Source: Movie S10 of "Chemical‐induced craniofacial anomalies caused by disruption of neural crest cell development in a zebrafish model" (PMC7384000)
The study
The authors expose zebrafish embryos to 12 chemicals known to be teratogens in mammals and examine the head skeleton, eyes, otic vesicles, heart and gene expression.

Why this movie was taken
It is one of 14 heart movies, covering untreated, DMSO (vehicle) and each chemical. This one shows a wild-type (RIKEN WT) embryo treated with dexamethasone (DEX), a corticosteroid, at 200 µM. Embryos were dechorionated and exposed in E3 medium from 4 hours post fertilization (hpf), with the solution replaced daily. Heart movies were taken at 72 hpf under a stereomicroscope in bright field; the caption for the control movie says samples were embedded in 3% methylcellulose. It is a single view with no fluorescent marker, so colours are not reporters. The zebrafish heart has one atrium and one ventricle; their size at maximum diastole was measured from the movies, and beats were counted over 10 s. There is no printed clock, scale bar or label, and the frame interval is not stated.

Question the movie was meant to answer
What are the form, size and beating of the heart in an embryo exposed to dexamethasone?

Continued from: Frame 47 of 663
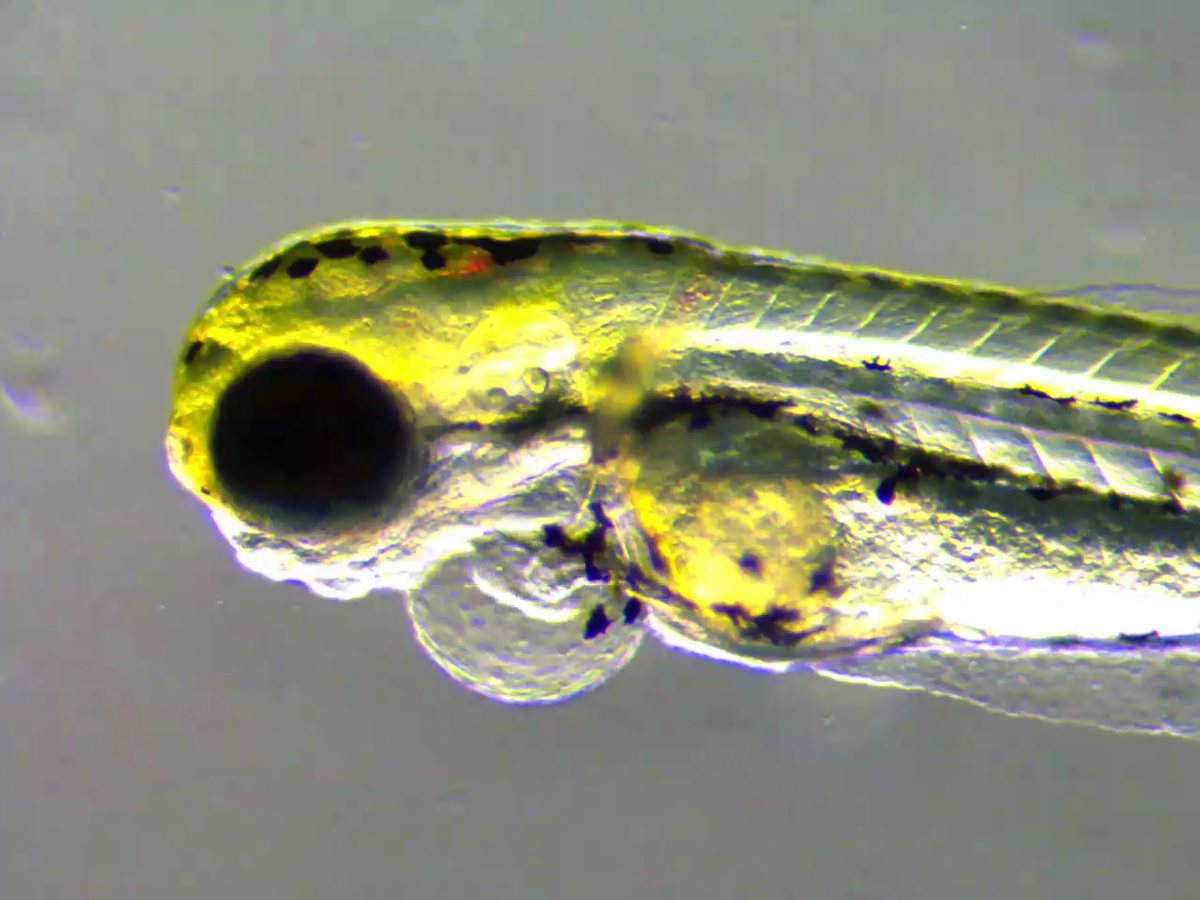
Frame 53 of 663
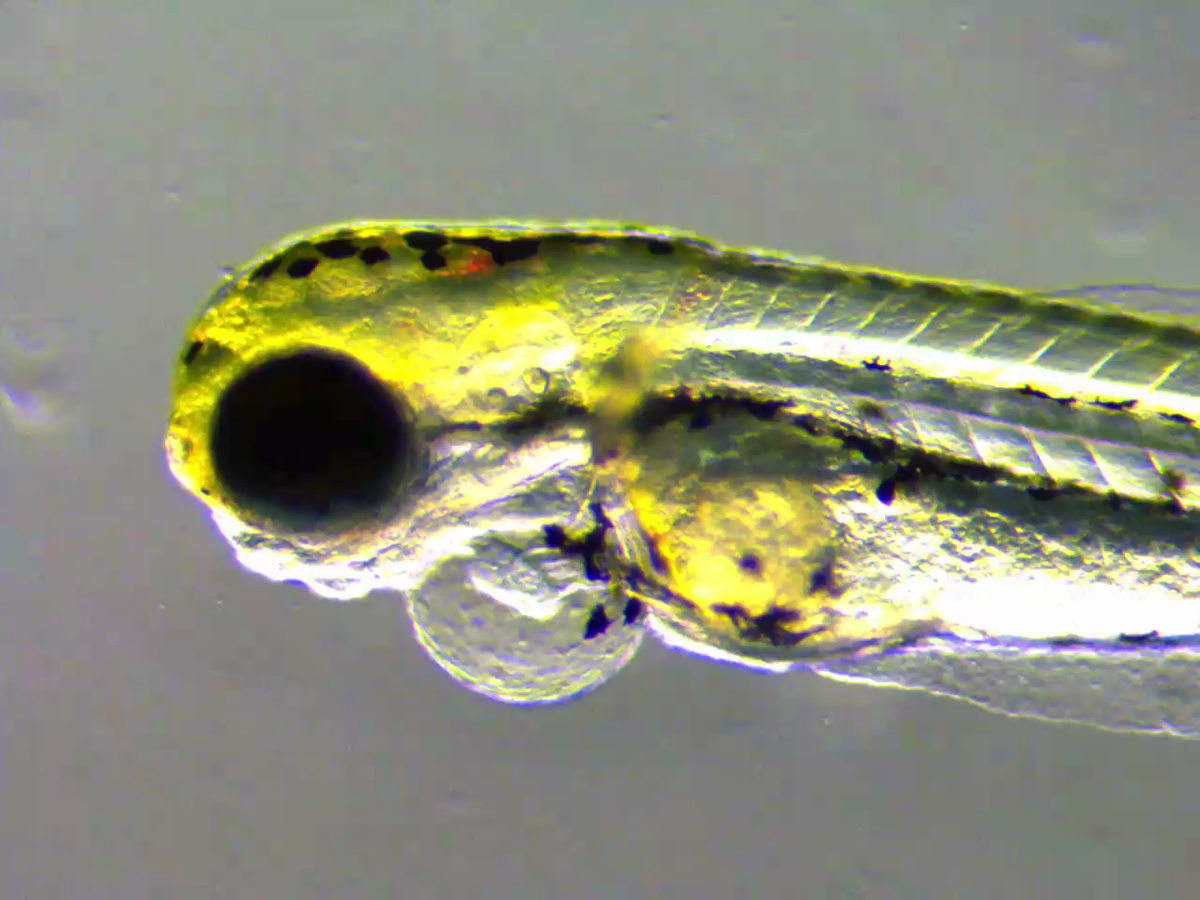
The ventricle is probably contracting again while the atrium refills. The smooth ventral curve persists at first, as the granular tissue inside the heart rearranges; then the rear of the wall pulls up and forward into a short, thick, blunt angle, and the inner contour merges with it. The front end, near the outflow side, hardly moves, so the stroke is mostly a rear-wall movement. The thickening fits muscle shortening around less blood, although overlapping chamber edges could also contribute.

As the wall bends, smooth pale patches open beside the pigment cells, where I expect the atrium. Frame 3 showed the same pairing, so its reading of ventricular contraction with atrial refilling, which I doubted at frame 11, now looks more likely. The chambers therefore seem to alternate, suggesting that conduction between them still works in this dexamethasone-treated larva. Blood flow itself isn't resolved, and the pericardium stays equally swollen, so how much each beat ejects remains unknown.

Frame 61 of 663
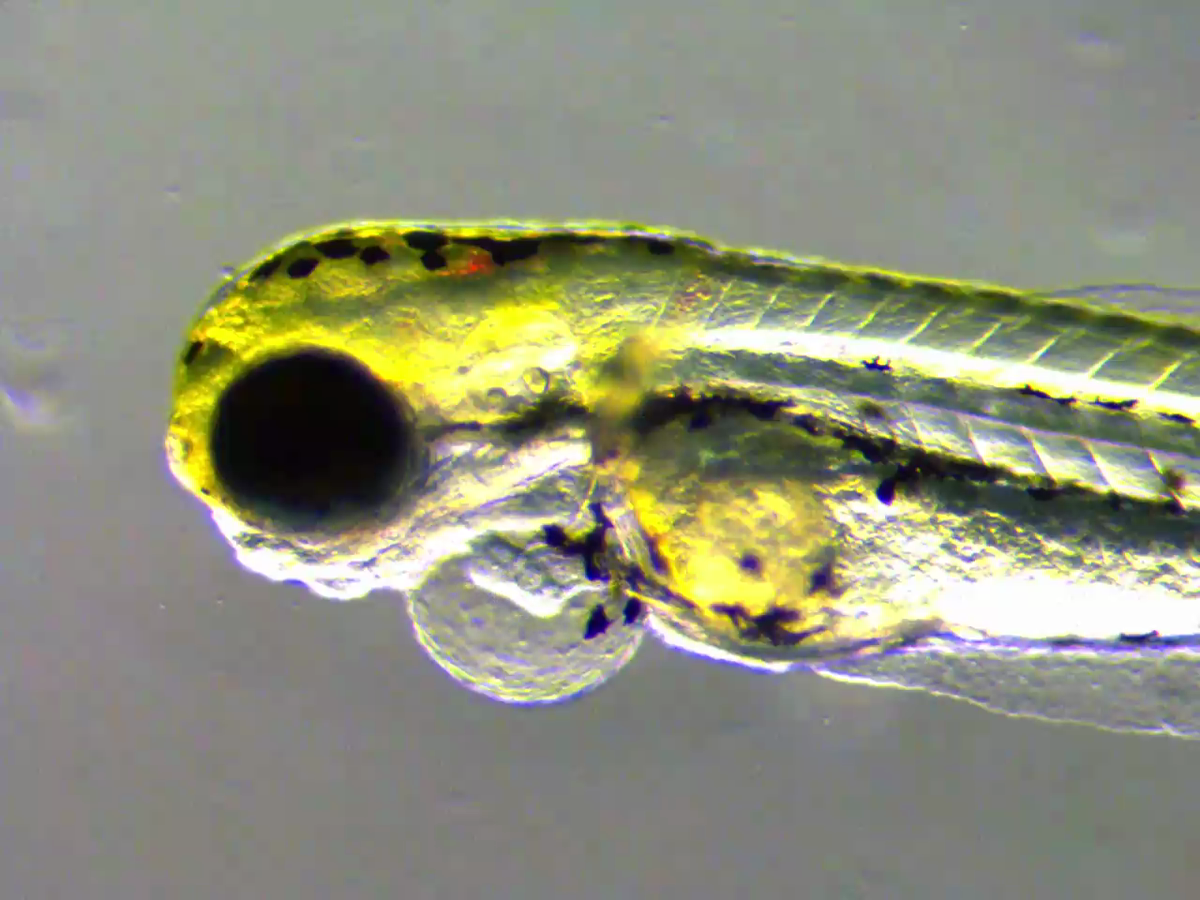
The atrium is probably continuing to refill while the ventricle stays small. The smooth pale patches beside the pigment cells give way to darker, granular tissue, while the ventral wall keeps its blunt angle and shifts only slightly. A ventricle receiving much blood should round outward, as it did at frame 27, and it doesn't.

The granular material shows no haemoglobin tint, whereas blood visibly tints the hearts of untreated and vehicle-treated larvae with each beat. It is therefore more likely relaxing or folded atrial wall, perhaps around plasma with few red cells, than packed blood.

The same order, a pale area and then granular tissue beneath a bent ventral wall, ran from frame 3 to frame 11. My suggestion there that losing the pale area meant atrial emptying now looks less likely than refilling. The repeat suggests a regular stage of the beat, between ventricular contraction and the next atrial one, but not yet its rate or the volume moved.

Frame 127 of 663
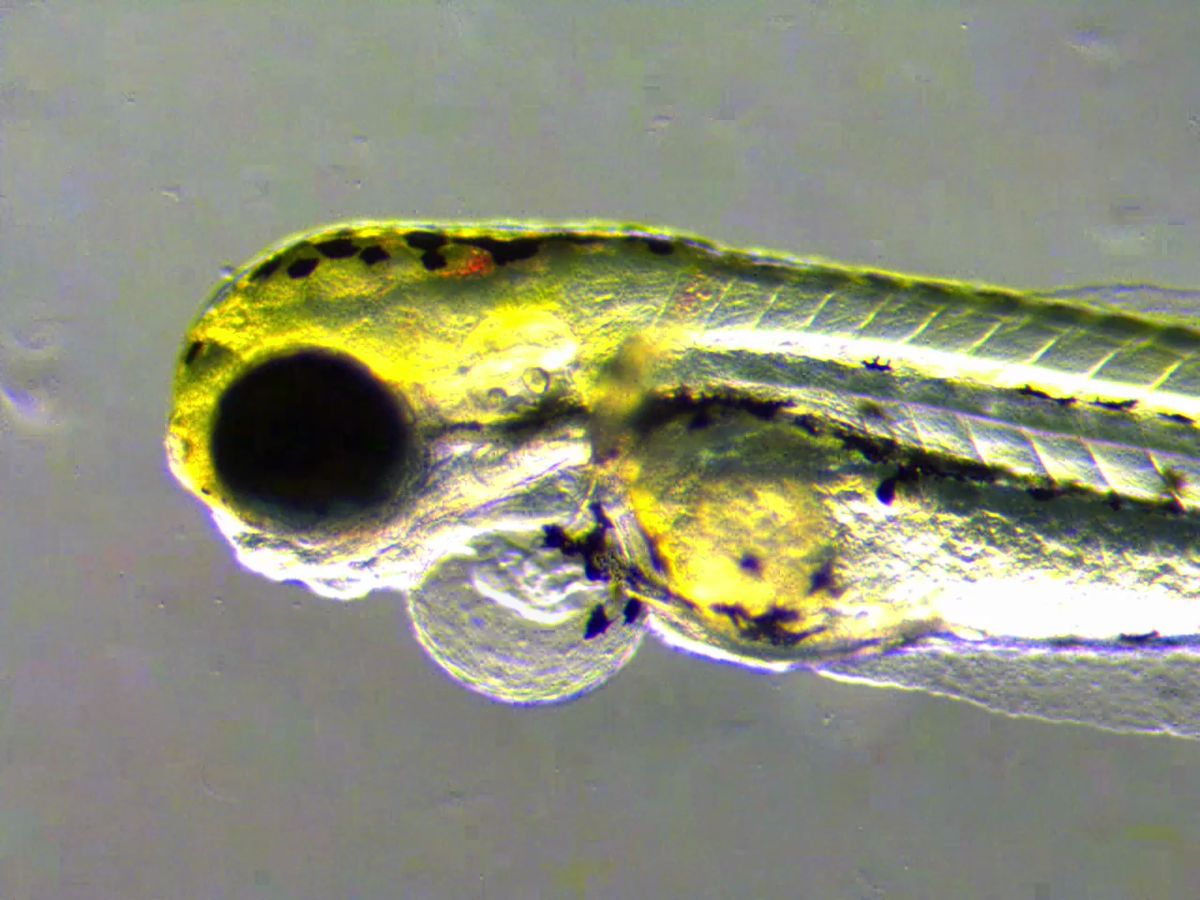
The heart keeps beating through the same sequence, with no lasting change in its form. In each beat the ventricle goes from a smooth outward curve to the short, thick, angular wall that I read as contraction, and stays small for about half the cycle while granular tissue occupies the probable atrium. The inner contour then separates again near the pigment cells as the ventral wall rounds out within a few frames, probably as a quick atrial contraction refills the ventricle.

Filling begins near frames 67, 83, 103 and 123, so four beats follow the one at frame 47 and each takes about 19 frames on average. The pacemaker seems fairly steady, and each atrial step is followed by one ventricular contraction. If the movie plays in real time at 30 frames per second, that would be roughly 95 beats per minute, slow beside the 171 reported for larvae of this age at 27 °C [PMC13262856]. But untreated and vehicle-treated larvae filmed in the same series beat about every 19 and 21 frames, so the low figure gives no sign of a dexamethasone effect. The pericardium is just as swollen, so regular beating coexists with the oedema.

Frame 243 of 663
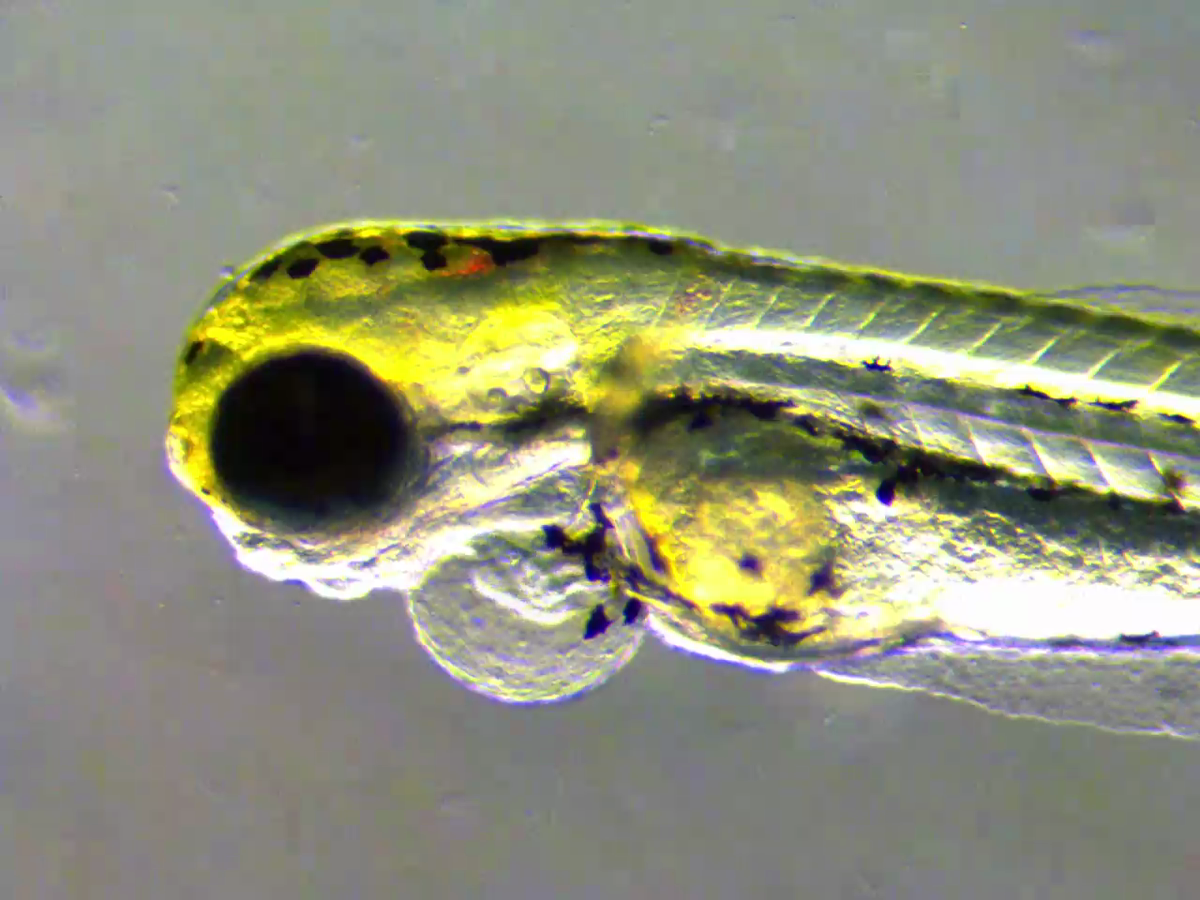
The dexamethasone-treated heart keeps its form and rhythm over this stretch, with no sign of dilating, weakening or stalling. At a matching point of the beat, the ventricle's filled outline and the separate inner contour look the same as at frame 127. In each beat the ventricle shortens into its bent form, stays small for about half the cycle, then rounds out again as the inner contour reappears, probably with atrial contraction.

Six beats separate the fillings near frames 123 and 239, about 19 frames each, with none missed, so the pacemaker holds a steady interval.

Yet this regular beat moves no visible blood. In untreated and vehicle-treated larvae filmed the same way, the artery and vein beneath the notochord shimmer with passing cells. Here the trunk stays still, and the heart shows no haemoglobin tint. The circulation therefore probably carries few red cells or hardly moves, through poor ejection, obstructed outflow or a shortage of blood cells.

The pericardial sac is equally swollen, as expected if fluid built up over hours of development. Poor circulation fits that state, but this movie can't tell which came first.

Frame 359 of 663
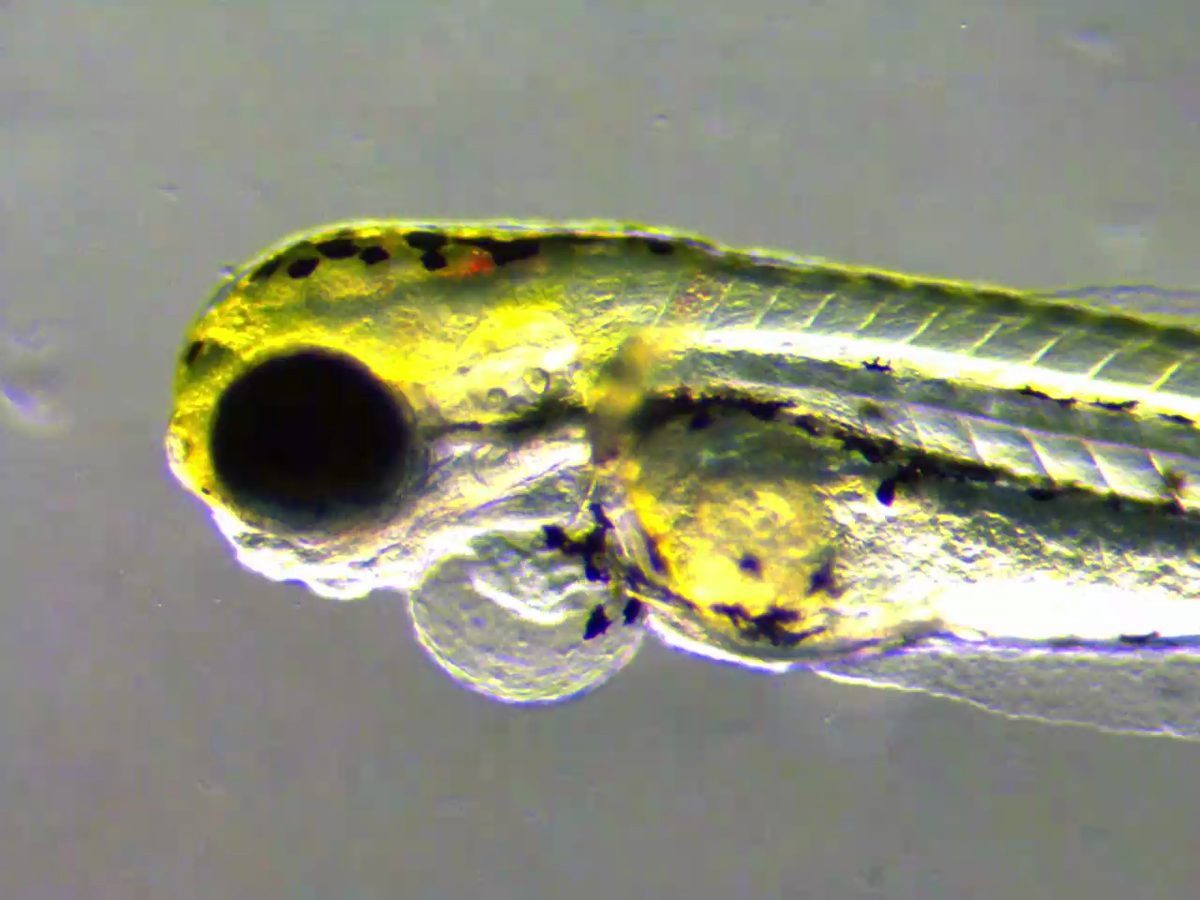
The heart continues the same steady beat, with no visible change in its size, shape or sequence since frame 243. Six more fillings follow the one near frame 239, the last near frame 355, again about 19 frames apart with none missed. Each refilling is followed by one ventricular contraction, so nothing suggests block between the chambers.

While contracted, the ventricle stays short and angular, and only a small part of its outline is regained by a slow sag of its wall. It then rounds out toward the rear as the inner contour separates. Passive filling therefore seems small, and most of the outline's return comes with the atrium's probable push.

The pericardium is equally swollen, and no blood cells are seen streaming through the trunk vessels, although such streaming is plain in control larvae. The stable rhythm of this dexamethasone-treated heart is therefore not evidence of useful output; excitation and contraction persist while visible circulation does not.

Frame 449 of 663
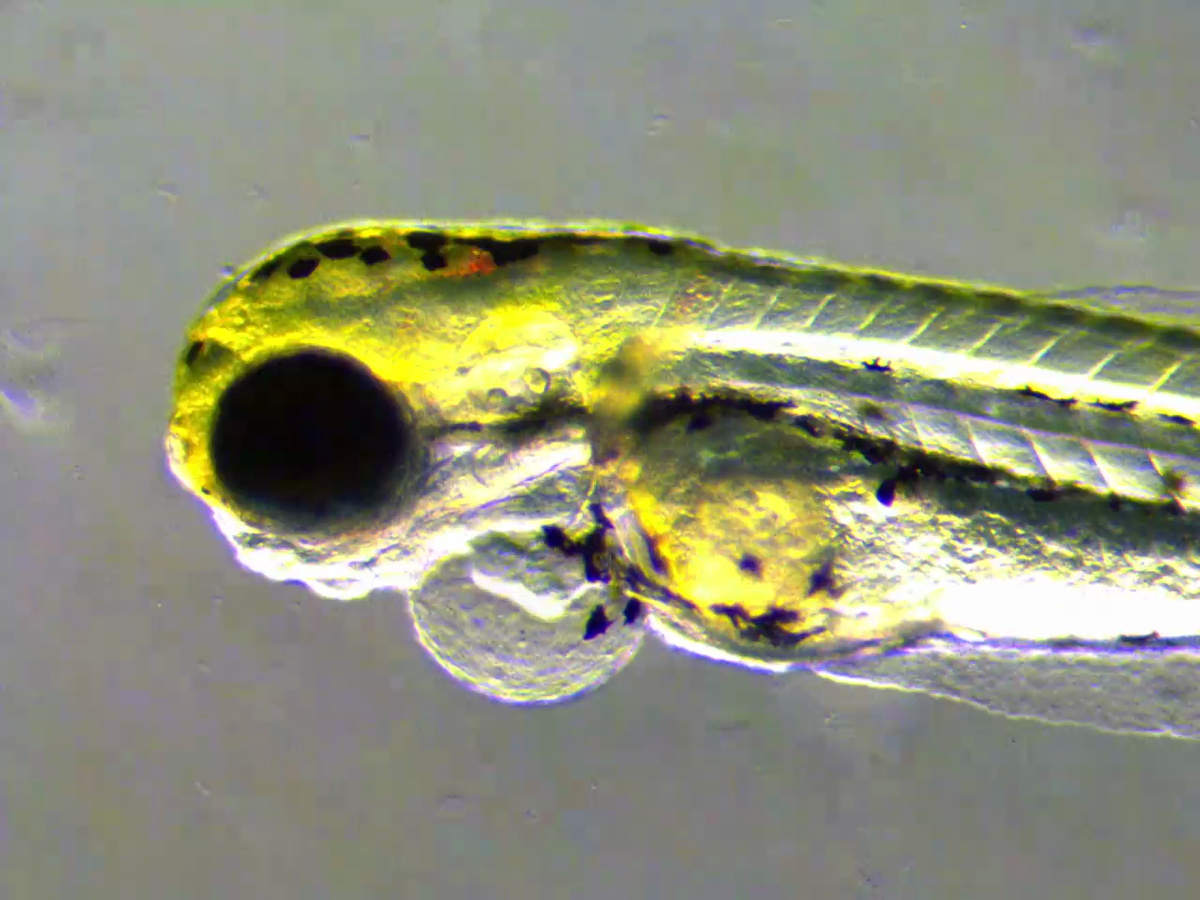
The heart is late in a beat, with the ventricle still short and the atrium probably filled again, where the previous note caught the ventricle full. Leading up to this, the ventricle rounded out within about two frames near frame 431 as the inner contour separated, the step I read as atrial contraction. It stayed full for several frames, then drew its rear wall up over about four. Pale patches opened beside the pigment cells as it shortened, and dark granular tissue has since replaced them. That tissue carries no haemoglobin tint, so it is probably atrial wall around plasma poor in red cells rather than packed returning blood.

Four beats separate the fillings near frames 355 and 431, 19 frames each on average, so the pacemaker keeps its earlier interval.

The heart is no smaller or weaker in outline, and the pericardium is equally swollen. Dexamethasone exposure is thus associated here with an oedematous heart that beats in a coordinated way without visibly circulating blood, and the movie does not show which defect came first.

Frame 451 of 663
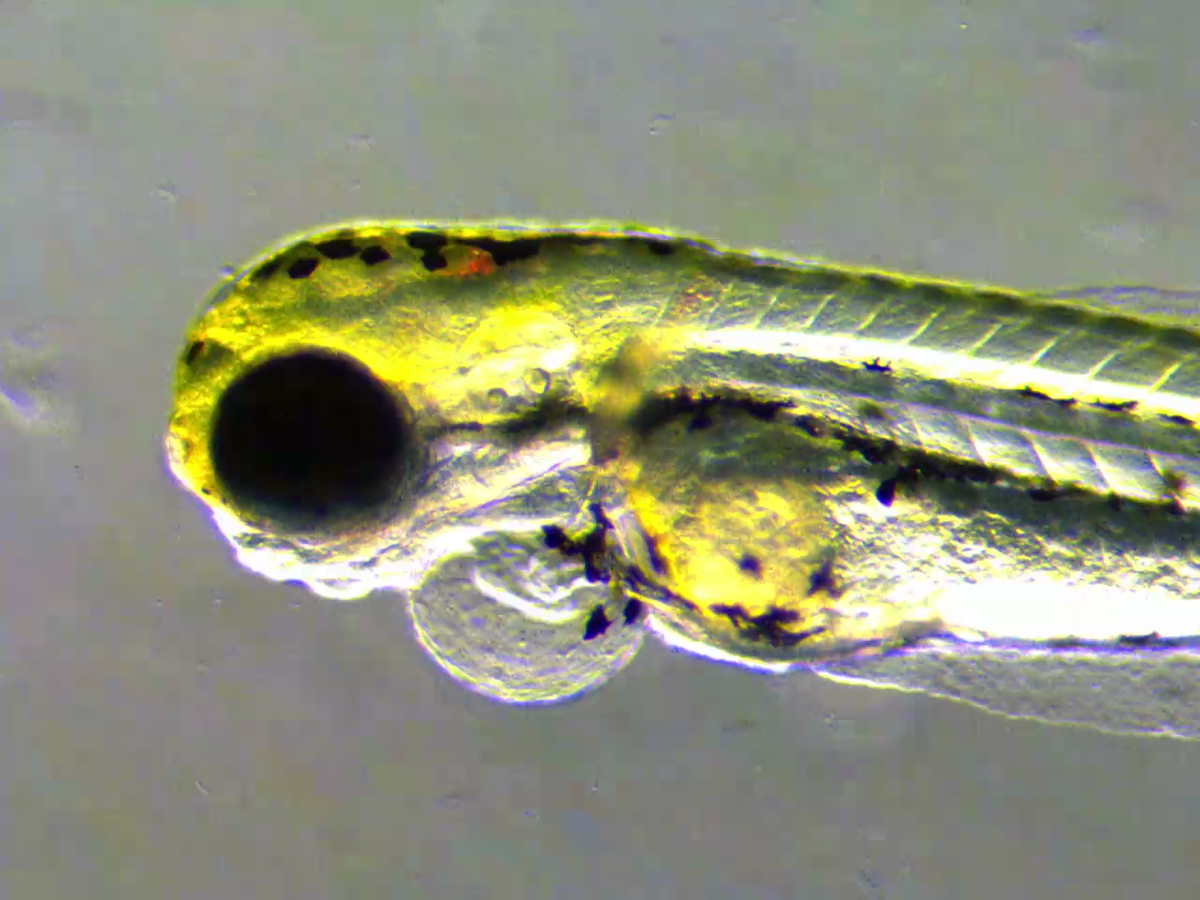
The atrium has probably just contracted and refilled the ventricle, the step expected after the late-beat state at frame 449. Within two frames the thick, angular ventral wall becomes a thinner, smooth curve extending toward the yolk, as relaxed ventricular muscle would when stretched by incoming fluid. At the same time, the inner contour separates from it, and the dark granular tissue beside the pigment cells breaks up into paler, streaked tissue. That loss of dark material as the ventricle rounds fits a filled atrium shrinking, although folding atrial wall could look similar and no tinted blood is seen to cross.

The ventricle's lowest point barely drops and its front end stays nearly fixed, so the visible expansion is small and mostly toward the rear. Refilling comes about 20 frames after the previous one near frame 431, close to the average beat. The atrial push thus still appears coordinated in this oedematous heart, but the volume transferred can't be measured from these outlines.

